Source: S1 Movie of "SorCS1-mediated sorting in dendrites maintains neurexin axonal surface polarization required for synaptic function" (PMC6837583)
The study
The authors use cultured rodent neurons, tagged proteins and live imaging to study how neurexin-1α (Nrxn1α) is transported inside neurons and what role the sorting receptor SorCS1 plays.

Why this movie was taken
To follow newly made Nrxn1α through the cell from a synchronised start. A wild-type rat cortical neuron, 8 days in culture, expresses EGFP-tagged Nrxn1α together with a "hook" (streptavidin-KDEL) that holds it in the endoplasmic reticulum. Biotin, added 10 min after imaging began, frees it from the hook; cycloheximide in the medium blocks new protein synthesis. Single panel: EGFP-Nrxn1α fluorescence in inverted grayscale, so darker means more signal. The axon, identified by live staining for the axon initial segment protein Neurofascin, is labelled "Axon" in the first frame. Confocal z-stacks every 5 min for 2.5 h at room temperature; the printed clock reads h:min:s. Scale bar 20 µm.

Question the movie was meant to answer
Once released, how does the Nrxn1α signal change over time in the cell body, dendrites and axon?

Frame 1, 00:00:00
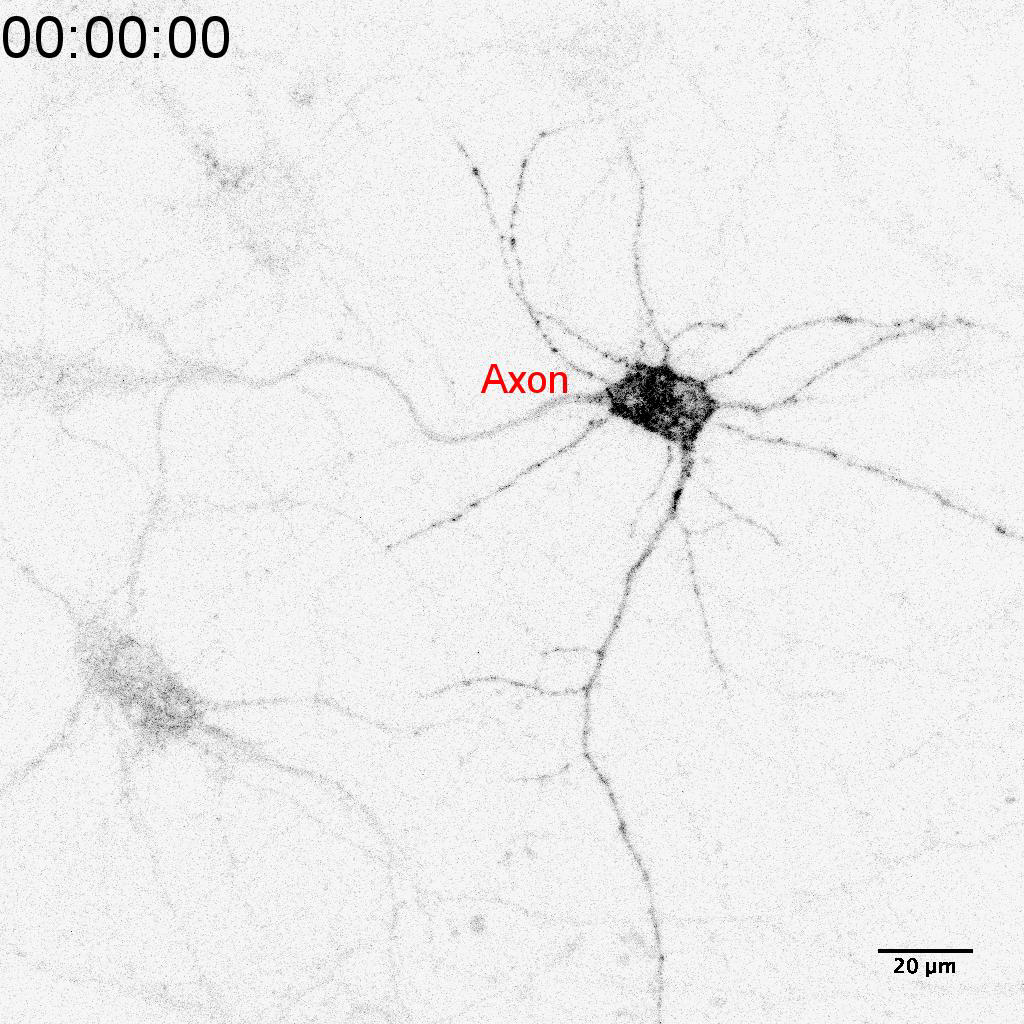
This neuron is holding a pool of newly made Nrxn1α in its endoplasmic reticulum, before biotin has been added. Nrxn1α is a transmembrane adhesion protein best known from presynaptic terminals, where it binds partners on the facing cell. To get there it must leave the ER, pass through the Golgi, and be sorted into carriers for the dendrites or axon. It could go straight to the axon or reach it by way of the dendritic surface, and SorCS1 is a candidate for steering that choice. Here the KDEL hook blocks the first step. Biotin at 10 min will compete the protein off the hook, and because cycloheximide stops new synthesis, later changes should mostly reflect movement of this existing pool.

The EGFP-Nrxn1α is concentrated in the cell body as a dense, mottled signal with paler patches, as expected for ER packed around the nucleus and other organelles. Weaker signal runs along the dendrites with scattered small spots, and a dense patch sits in the thick dendrite near the cell body. Since ER extends into dendrites, this is probably retained protein, though some leakage past the hook cannot be excluded. The axon carries only faint, smooth signal, a low baseline for judging later arrival.

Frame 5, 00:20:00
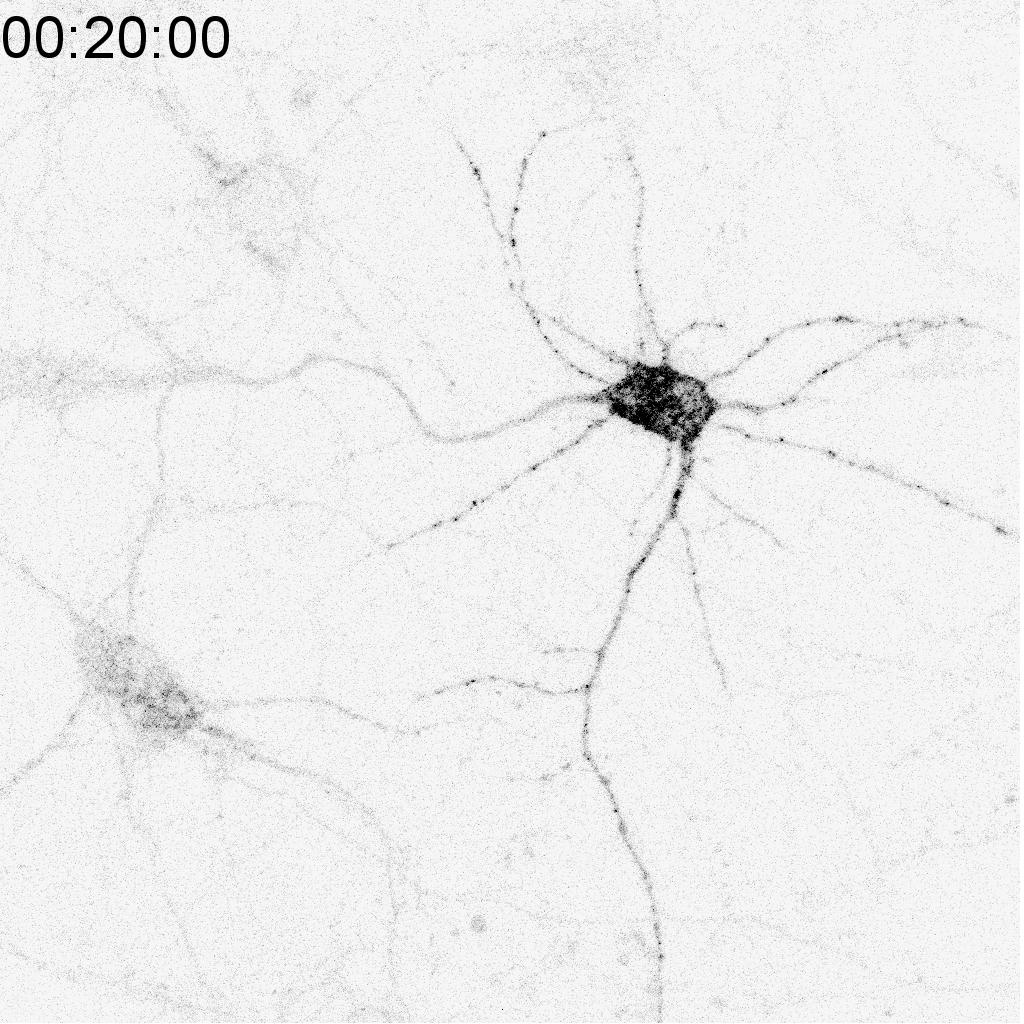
Ten minutes after biotin, the released Nrxn1α is probably only starting through the early secretory pathway, since the neuron has not yet visibly redistributed it on a large scale. Exit needs biotin to enter the cell and displace the hook, followed by packaging at ER exit sites and passage through the Golgi, all slowed at room temperature. The cell body still holds most of the EGFP-Nrxn1α in a mottled pattern, with no clear compact Golgi-like mass.

The dendrites show the first hint of change: by 20 min several carry sharper dark spots, and the patch in the thick dendrite looks more compact. These could be cargo gathering at dendritic ER exit sites or in ER-Golgi intermediate compartments, where other released cargo collects in rat cortical dendrites that mostly lack Golgi markers (PMC5624785). They could also be early carriers, but spots were present before biotin and 5-min sampling cannot track them.

The axon stays faint and smooth, without discrete puncta. A weakly labelled neighbour is already responding: its cell-body signal, evenly mottled before biotin, starts to clump at 20 min, so it is probably a low expresser with less cargo to move. Faint signal in the surrounding neurites may therefore be low-level Nrxn1α, autofluorescence or both, and the source of the axon's baseline cannot be told.

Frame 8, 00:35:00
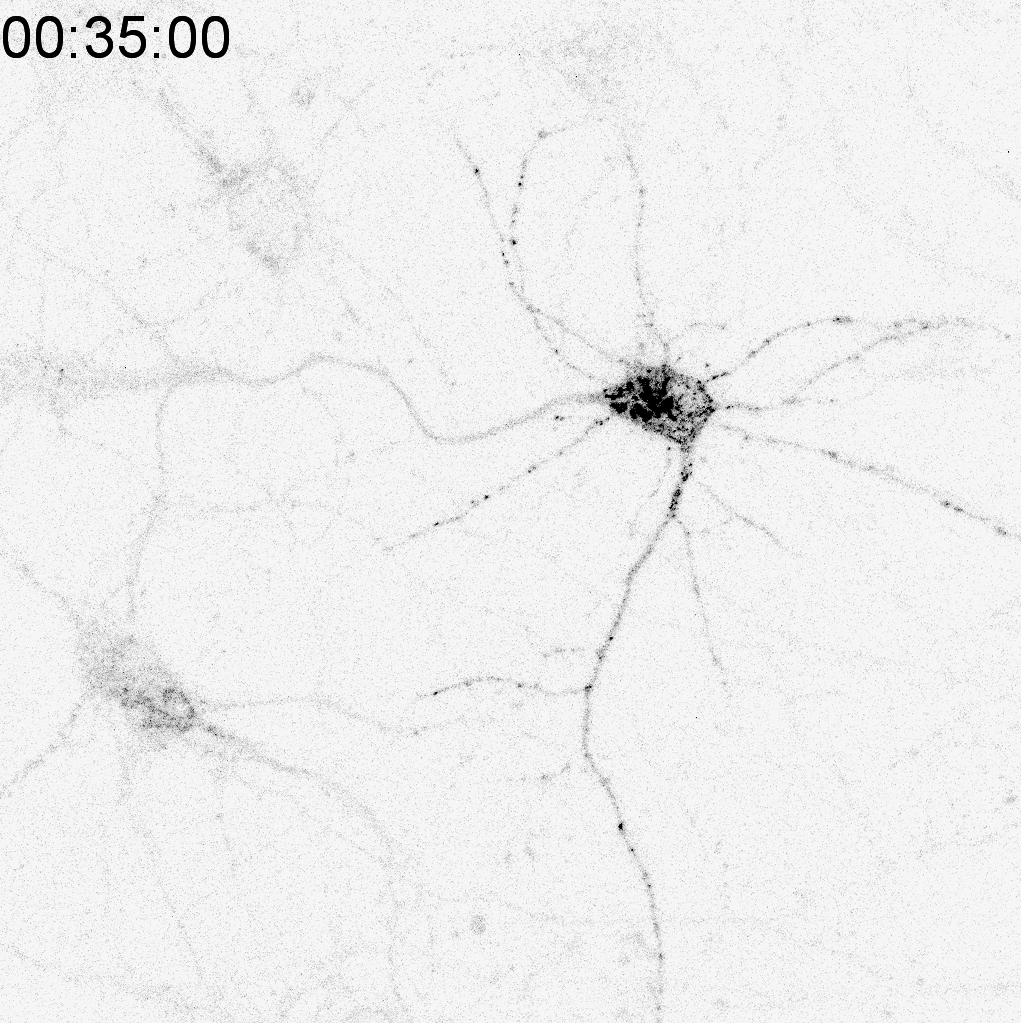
The neuron is now moving Nrxn1α out of the ER in bulk and gathering it in what is very probably the Golgi. The cell body still looks broadly mottled at 25 min, but by 30 min dense clumps have emerged, and by 35 min they form thick, lobed masses to one side of a paler round area, probably the nucleus. The surrounding reticular signal thins at the same time. Bleaching alone could not produce this local concentration, which fits biotin having freed the cargo, with ER exit outpacing departure from the Golgi. Without a Golgi marker, the identification rests on shape and timing; the weakly labelled neighbour, whose signal clumped clearly by 25 min, shows the same kind of response.

The dendrites follow a similar pattern: their diffuse signal weakens while discrete puncta remain, and the patch in the thick dendrite becomes a string of compact clusters. These may be ER exit sites, ER-Golgi intermediate compartments or carriers, and less probably Golgi outposts, which are found in only a minority of dendrites, usually near the cell body. Their direction cannot be read at 5-min intervals. The axon shows no clear puncta or rise in signal, so axonal delivery is not yet detectable 25 min after biotin.

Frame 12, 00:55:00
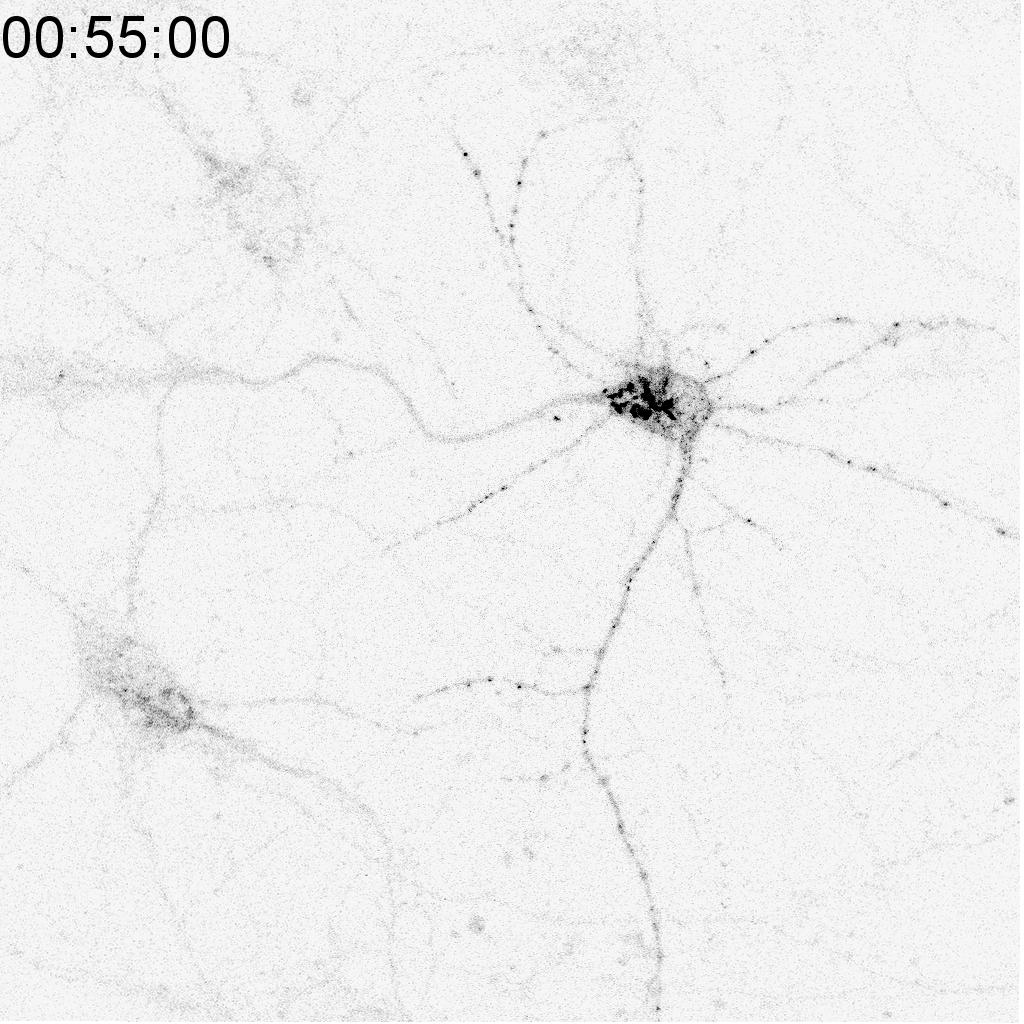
The neuron has now moved most of its visible Nrxn1α out of the ER, and its Golgi is probably beginning to release cargo. In the cell body, the reticular signal and small peripheral spots fade steadily, leaving a pale nuclear region beside lobed masses that become slimmer and sharper-edged. With the hook released and synthesis blocked, the ER empties without being refilled. The Golgi masses are too dense on this display to judge their total content, so their slimming may reflect export, loss of overlying ER signal, or some bleaching.

The thick dendrite loses its proximal clusters, mostly by 50 min, and fine puncta are now spread along this and other dendrites. The clusters therefore behaved as a transient stop, such as ER exit sites or ER-Golgi intermediate compartments, but whether their cargo moved outward, back to the cell body or to the surface cannot be read. Many of the remaining dendritic spots sit at sites already marked before biotin; others appear and vanish between frames and are better candidates for carriers.

The axon, despite leaving the cell body on the Golgi side, still has no clear puncta or rise above baseline 45 min after biotin. Possible carriers are so far seen in dendrites only, which is compatible with a dendrite-first route but does not yet demonstrate one.

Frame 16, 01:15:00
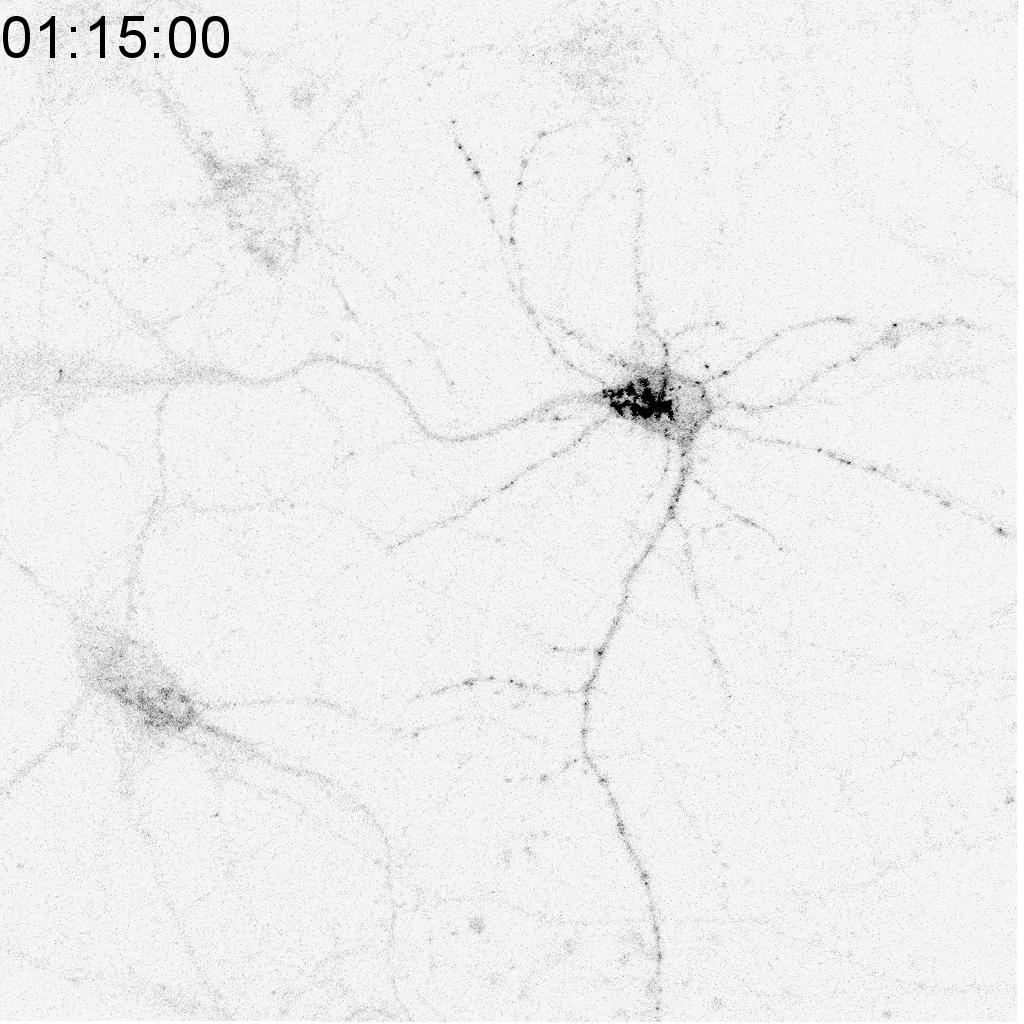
The neuron has entered a slower phase: a large store of Nrxn1α sits in the Golgi while some cargo is probably being exported to dendrites. The dense Golgi area stays at about 40-46 µm² from 55 to 75 min after shrinking earlier, as if late arrival from the ER and export now roughly balance, although the saturated display hides changes in content. The Golgi stays on the axon side of the nucleus, but by 75 min its smooth lobes have become more ragged and closely packed. That could reflect carriers budding from it or simple rearrangement. Many small spots in the rest of the cell body have faded, consistent with ER-to-Golgi traffic running down.

The clearest new delivery is in a short dendrite beside the Golgi. It was barely visible at 55 min, and by 70-75 min puncta line its base, continuous with a strand of Golgi signal. Elsewhere dendritic puncta shift between frames, and several bright ones give way to finer, more even signal. This could be smaller carriers or surface insertion, which total EGFP cannot separate.

The axon remains faint and without clear puncta 65 min after biotin, so dendritic traffic still precedes any detectable axonal arrival.

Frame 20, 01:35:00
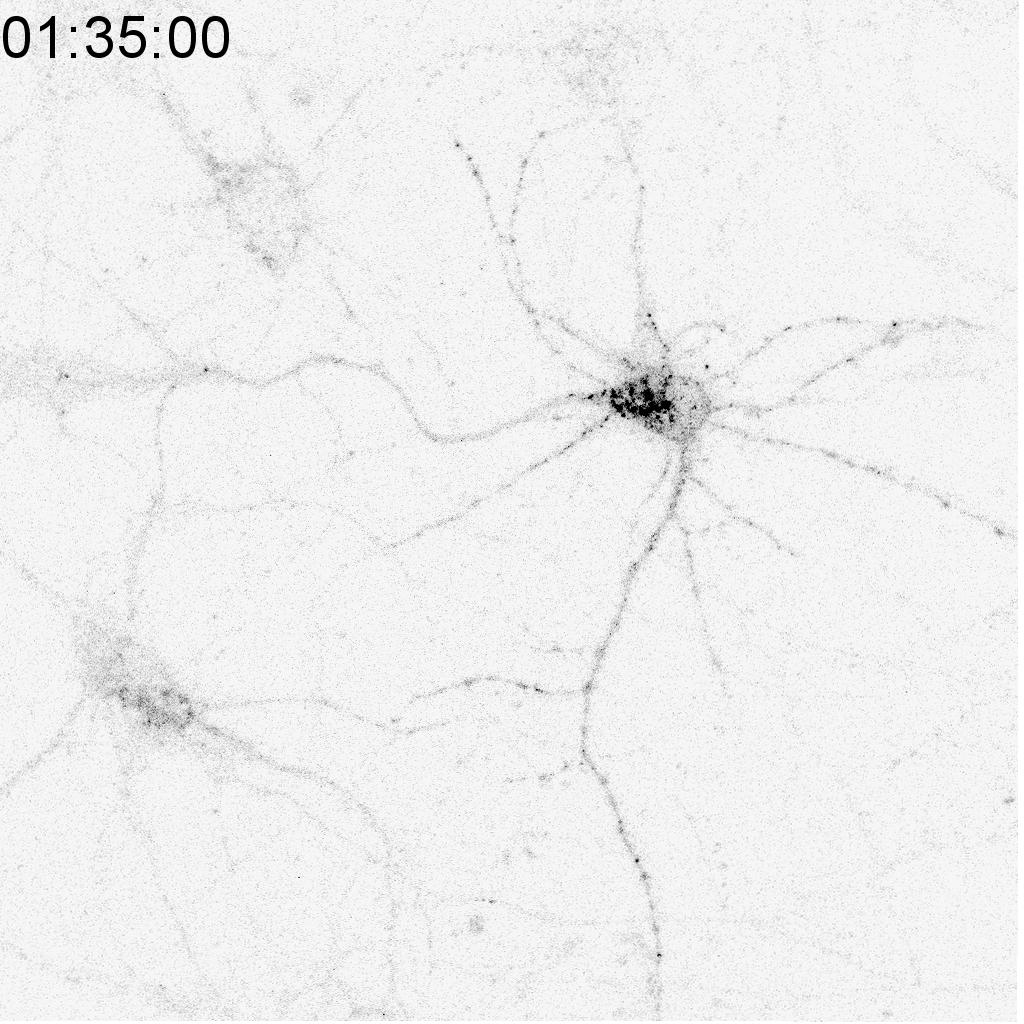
The neuron has shifted to net export of Nrxn1α from the Golgi, and some carriers probably now reach the start of the axon. The Golgi's packed lobes break up from about 80-85 min, and by 95 min their dense area has fallen by about a third, with many small puncta around it. Scattering of Golgi elements may contribute, but the nearly steady signal of the weakly labelled neighbour argues against bleaching as the main cause.

From 80-85 min, faint diffuse signal also begins to rise around the cell body and the bases of its dendrites. It grows as the Golgi dims, so it is probably Nrxn1α arriving at the somatodendritic surface and revealing thin membrane, although total EGFP does not report the surface directly.

Distinct puncta gather where the axon leaves the cell body, from about 85 min and most clearly at 95 min. They could be carriers entering the axon or Golgi-derived elements held before the initial segment. Farther out, the shaft is still mostly smooth. One spot far along it stays near the same place from 85 min, where other neurites meet the axon; with little between it and the cell body, it may belong to another process.

Dendritic delivery continues: puncta extend farther along the process above the Golgi and line the base of the dendrite beside the axon.

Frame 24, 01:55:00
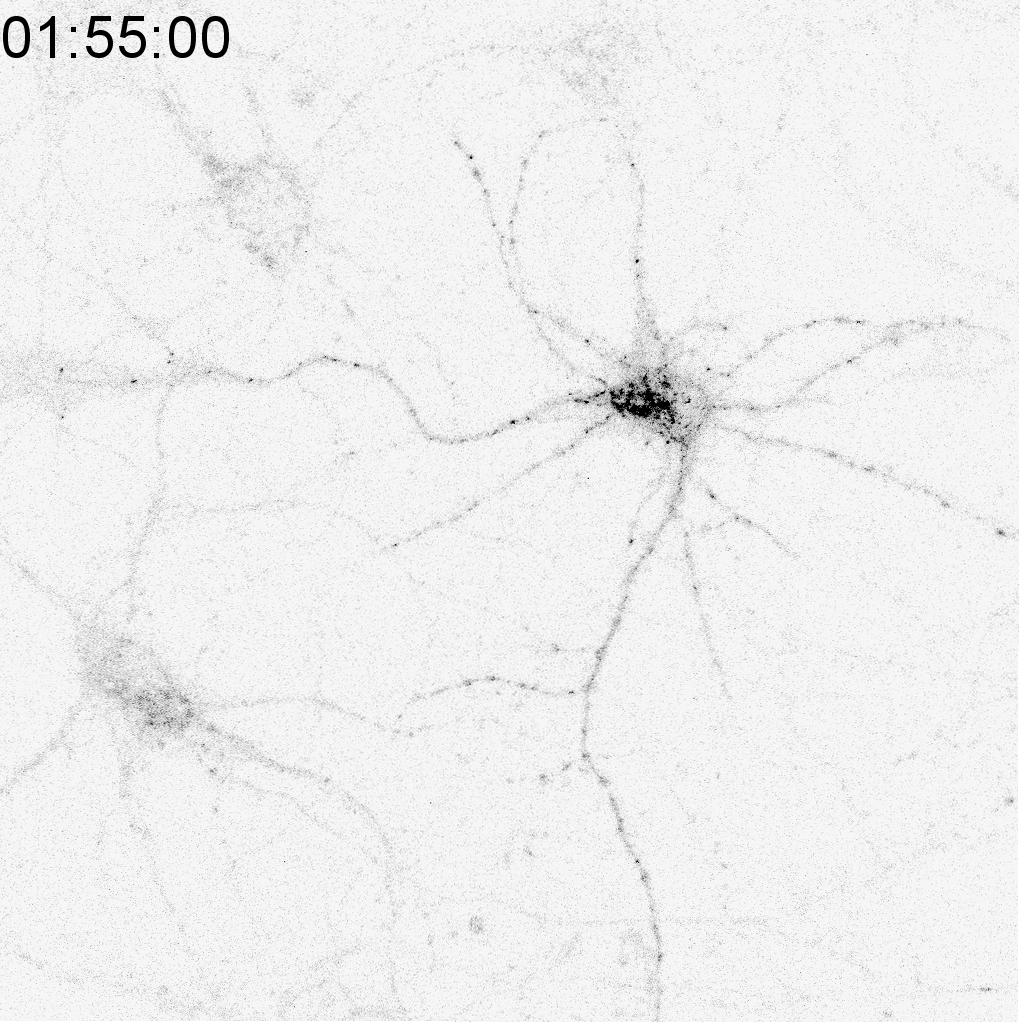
The neuron is now delivering Nrxn1α into the axon, not just to its base. A dense strand of carriers fills the proximal axon at 100 min, with puncta out to about 25 µm. They reach about 40 µm by 105 min, and by 110 min new ones lie about 70 µm out. Puncta along the shaft rise from one or two to about eleven, and its overall signal above background grows by nearly half. This outward order fits microtubule motors carrying vesicles through the initial segment; in C. elegans, axonal neurexin depends on kinesin-3 (PMC8827443). Single carriers cannot be followed at 5-min intervals. Bleaching cannot explain a rise, and the hook and cycloheximide point to the released pool as the source. From 105-110 min spots also appear in thin processes meeting the far stretch.

The Golgi looks more joined up at 115 min, but its dense area stays about a third below its 75-min value, so the earlier loss has not been reversed. Diffuse signal around the cell body keeps rising, which suggests that surface delivery there began before the axon filled.

Dendrites keep their puncta while the axon fills, so axonal delivery is not visibly draining them. Clear axonal arrival about 90-95 min after biotin fits transit through somatodendritic membrane and endosomes. Later direct export from the Golgi would look the same, and earlier work on Nrxn1α favoured such direct axonal targeting (PMC8946247).

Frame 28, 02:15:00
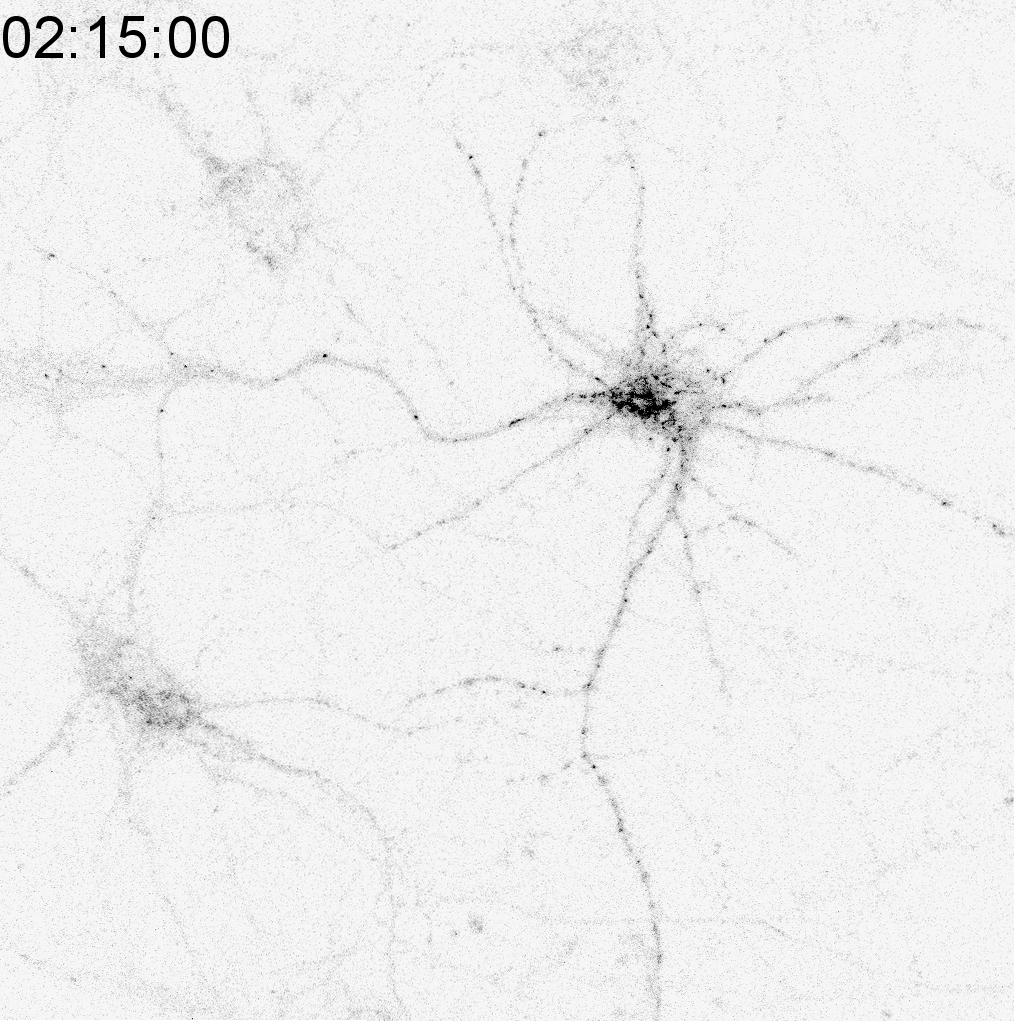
The neuron is now supplying the axon and dendrites at the same time, with carriers probably still leaving the Golgi. From about 130 min, the Golgi changes from a packed mass into looser, curved bands, and short rods and puncta spread through the surrounding cell body. This is the shape expected of post-Golgi tubules and vesicles, though endosomes carrying internalised Nrxn1α would look similar, and the dense core shows that much cargo remains. Diffuse signal around the cell body and dendrite bases is still rising slightly, as continued surface delivery would produce.

Fresh puncta collect at the base of the dendrite above the Golgi and of the thick dendrite, most clearly at 130-135 min. Dendritic delivery therefore continues after axonal arrival, so the neuron has not simply switched destination from dendrites to axon.

The axon keeps its raised signal, with puncta changing position between frames. In a companion neuron filmed every second about 2 h after biotin, axonal puncta moved mostly away from the cell body, so much of this traffic is probably outward. Spots continue to appear in thin processes meeting the axon's far stretch. One of these widens toward the weakly labelled neighbour and may belong to that cell, while another could be a collateral. The slow, shared filling still cannot separate dendrite-to-axon transcytosis from direct export.

